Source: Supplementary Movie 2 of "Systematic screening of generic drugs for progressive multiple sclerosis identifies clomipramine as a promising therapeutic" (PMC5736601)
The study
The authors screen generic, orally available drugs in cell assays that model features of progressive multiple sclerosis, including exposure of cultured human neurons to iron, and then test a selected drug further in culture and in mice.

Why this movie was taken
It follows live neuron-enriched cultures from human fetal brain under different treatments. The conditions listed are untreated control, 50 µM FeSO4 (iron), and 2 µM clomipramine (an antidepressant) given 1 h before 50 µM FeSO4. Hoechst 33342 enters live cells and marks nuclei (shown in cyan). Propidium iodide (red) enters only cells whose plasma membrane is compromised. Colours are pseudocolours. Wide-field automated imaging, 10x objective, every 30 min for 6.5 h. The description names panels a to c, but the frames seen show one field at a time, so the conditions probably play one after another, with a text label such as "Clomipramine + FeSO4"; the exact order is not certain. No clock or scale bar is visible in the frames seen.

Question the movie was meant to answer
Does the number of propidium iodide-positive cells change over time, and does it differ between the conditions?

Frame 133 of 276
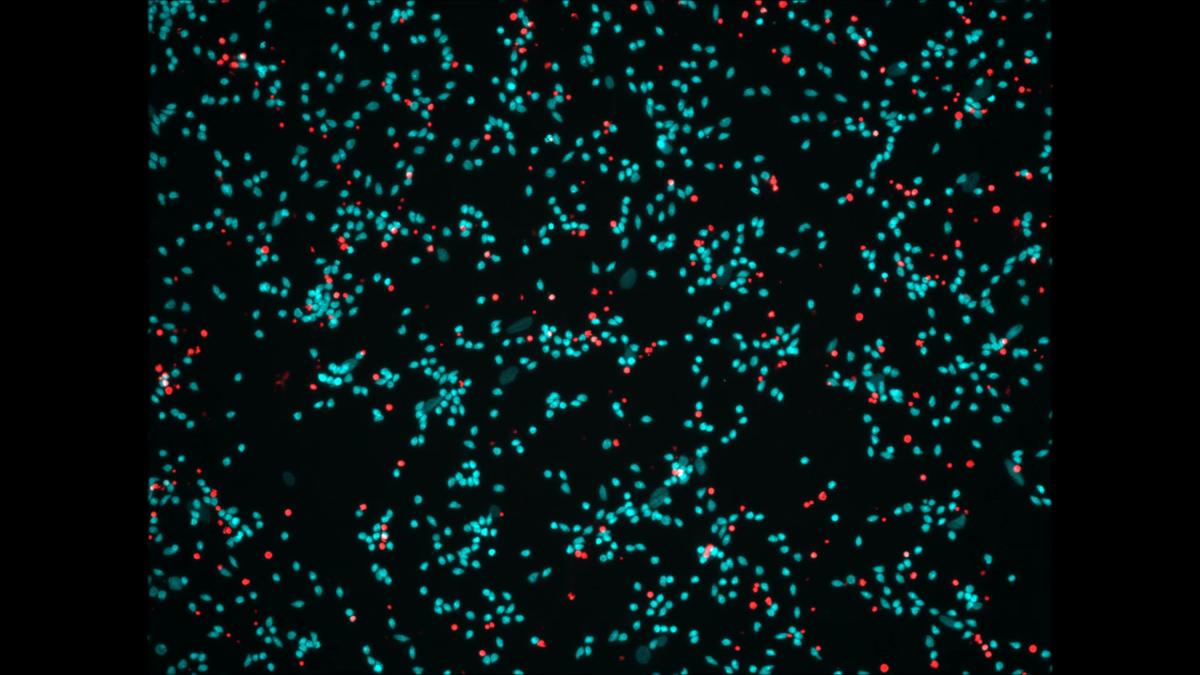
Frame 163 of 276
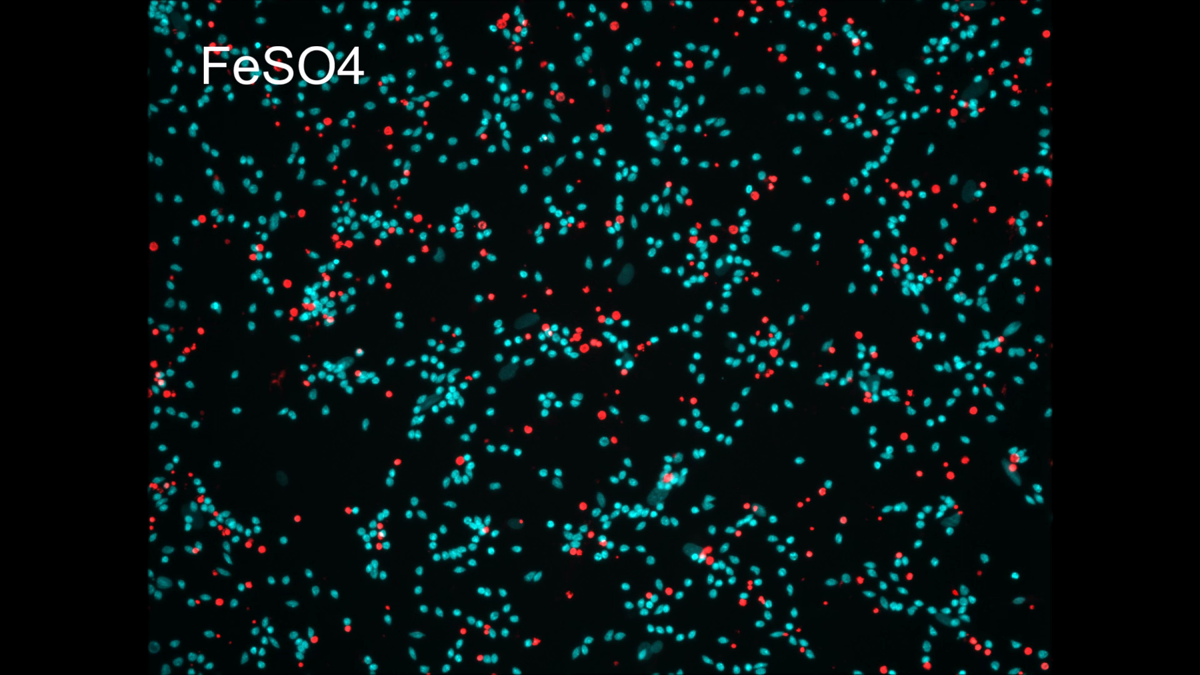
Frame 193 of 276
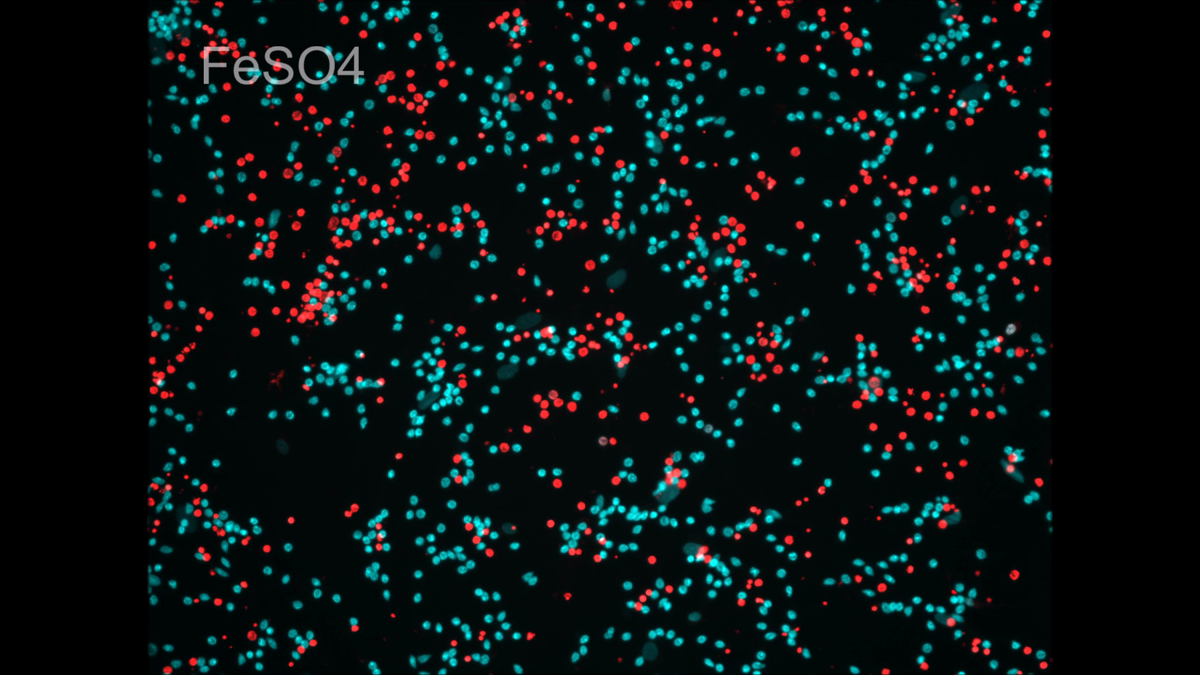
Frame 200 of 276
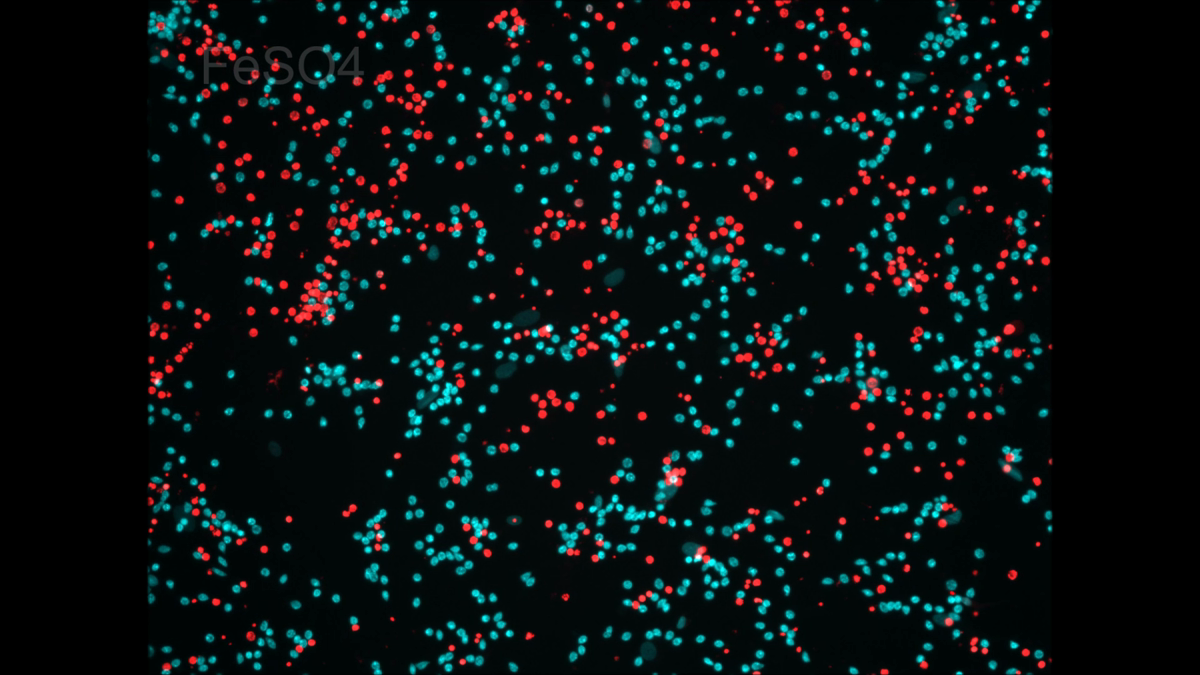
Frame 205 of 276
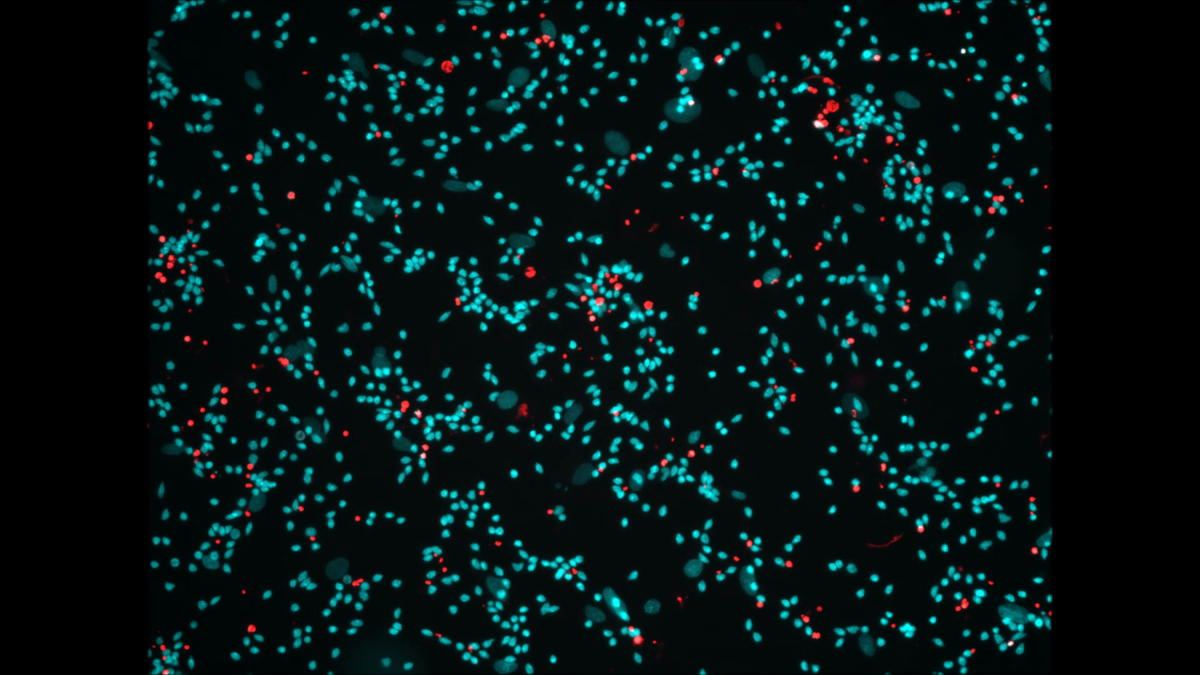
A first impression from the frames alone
Neuron groups lying on or beside large faint nuclei seem to resist iron. In the close-up, several groups that stay largely sealed contain or overlie a large, faint, probably astrocytic nucleus. The small group below the central chain, which has no such nucleus visible within it, dies almost completely. Astrocytes are known to support neuronal glutathione and store iron, so local protection is plausible. The link is inference from a few groups. Some cells near large nuclei do die, and cluster size is a confounder. It also bears on the drug result, because large nuclei look more numerous in the clomipramine field.

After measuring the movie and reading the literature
Cells beside large pale nuclei survive iron better
In two iron-treated fields of human fetal brain cultures, cells with small nuclei lying close to a large, pale nucleus became leaky somewhat less often (29 of 164 against 152 of 551 in the first), but what the large cells are, and whether they cause this, was not tested.

What cannot be tested comes first: no frame carries a cell-type stain, there is one field per condition in each movie, and nothing was manipulated. Cell identity, cause and mechanism therefore stay open.

The first reader suspected that small nuclei beside large, pale ones were spared from iron. I tracked small nuclei and asked whether distance to a large nucleus predicted propidium iodide entry. In the iron field of Movie 2, 183 of 723 sealed nuclei became dye-positive, against 30 of 804 in control. Using large nuclei picked in the first time point, 29 of 164 within 40 pixels became positive against 152 of 551 farther away. Adjusted for density and region the odds ratio was 0.56, P 0.03. Nuclear shape terms left 0.58, and an analysis with no tracking, using last-frame picks, gave 0.53. Density did not protect, so cluster size is not the explanation.

Not every test agreed. Within 30 pixels one version gave P 0.23; automatic picks gave P 0.14 at 40 pixels, and hand picks with shape terms P 0.085 at 20 pixels. Several radii were tried without correction.

Movie 1 agreed only at short range. Within 20 pixels, 19 of 94 became positive against 323 of 941. Without tracking this shrank to 66 of 198 against 545 of 1413, which is not significant, and nothing was seen at 60 pixels. Tracks are lost more often near large nuclei, so part of the tracked effect may be bias. Control deaths showed no protection, 9 of 116 against 41 of 643, but those numbers are small.

The effect is a bias, not a rule. The left-middle group lost none of 11 nuclei, yet around several other large nuclei about half of the neighbours died. The reader's examples were real but favourable. In Movie 1, 13 of 61 large nuclei themselves read as dye-positive by the end, and their neighbours did worse, which fits shared damage as well as lost support.

The Methods name astrocytes as the main contaminant, so local astrocyte protection is plausible; a shared favourable patch of substrate is nearly as likely. The opened figures show only averaged percentages, and the passages read do not discuss glial proximity; Fig. 1 and the datasets were not opened. Protection of neurons by an astrocyte layer is known. What remains new is a modest distance association in two iron fields. It is too small and local to account for clomipramine's effect. Staining the same fields for GFAP and MAP-2 across replicate wells would decide.

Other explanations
1. Shared niche (about 30%): better substrate or attachment favours both large flat cells and hardy small ones. For: nothing was manipulated; the Movie 2 trend reaches 60-90 px, beyond contact. Against: a smooth regional map and shifted-map nulls do not remove it. Not separable here.
2. Different neighbours (about 12%): small nuclei near large ones may be glia or progenitors. For: no cell-type stain. Against: nuclear area, brightness and shape terms leave the effect, but these are weak identity markers.
3. Measurement bias (about 15%): unequal track loss, and fragments of large nuclei counted as sealed cells. For: Movie 1 shrinks from 0.43 to 0.80 without tracking. Against: Movie 2 does not shrink; centres within 5 px excluded; PI scored in red only.
4. Chance in two fields, with several radii tried (about 8%).
5. Cluster size or density: not supported; its coefficient is near zero or slightly towards more death.

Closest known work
Nearest opened: PMC6460290 (passages). Rodent cortical neurons plated on astrocytes survive oxidant injury better than neurons alone. Same: astrocytes protect neurons from oxidative death. Differs: a whole-well comparison with identified cells and paraquat. What is left as new is only the within-well, cell-by-cell distance association under ferrous iron, with unidentified large nuclei.
PMC8834068 (passages opened): iron neurotoxicity in human fetal neurons of over 80% purity; no proximity analysis in the passages found.
Abstracts only, not opened: PMC6115796 (astrocyte glutathione protects neurons in mixed culture from t-BOOH); PMC6387089 (astrocyte co-culture against 6-OHDA); PMC3787737 and PMC3874684 (astrocyte iron uptake and iron resistance); PMC3312890 (engulfing astrocytes spare neurons from contact-induced death).

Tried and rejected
Density as cause: not supported. Biased choice of large nuclei: re-picked at the first time point, though I had already seen both end frames, so this is not truly blind; result kept. Hand-picking: the automatic detector found 21 of 27 and 46 of 61; same direction, weaker. Large-nucleus number as the explanation of the drug result: automatic counts are higher in clomipramine (47 against 23-25), as the reader noted, and in both Movie 1 drug fields and its control (84-97 against 50 in iron), but counts depend on display contrast and frame. A roughly halved risk confined to nearby cells cannot alone take new PI entry from 183/723 to 30/723; this is arithmetic inference, not a test. Track quality: 34-45 PI reversals per field. The clomipramine dead count fell from 202 to 148 at its last two points, so they were left out. Dead against sealed large nuclei: confounded. Time to PI entry was not modelled; only status at chosen end points was.

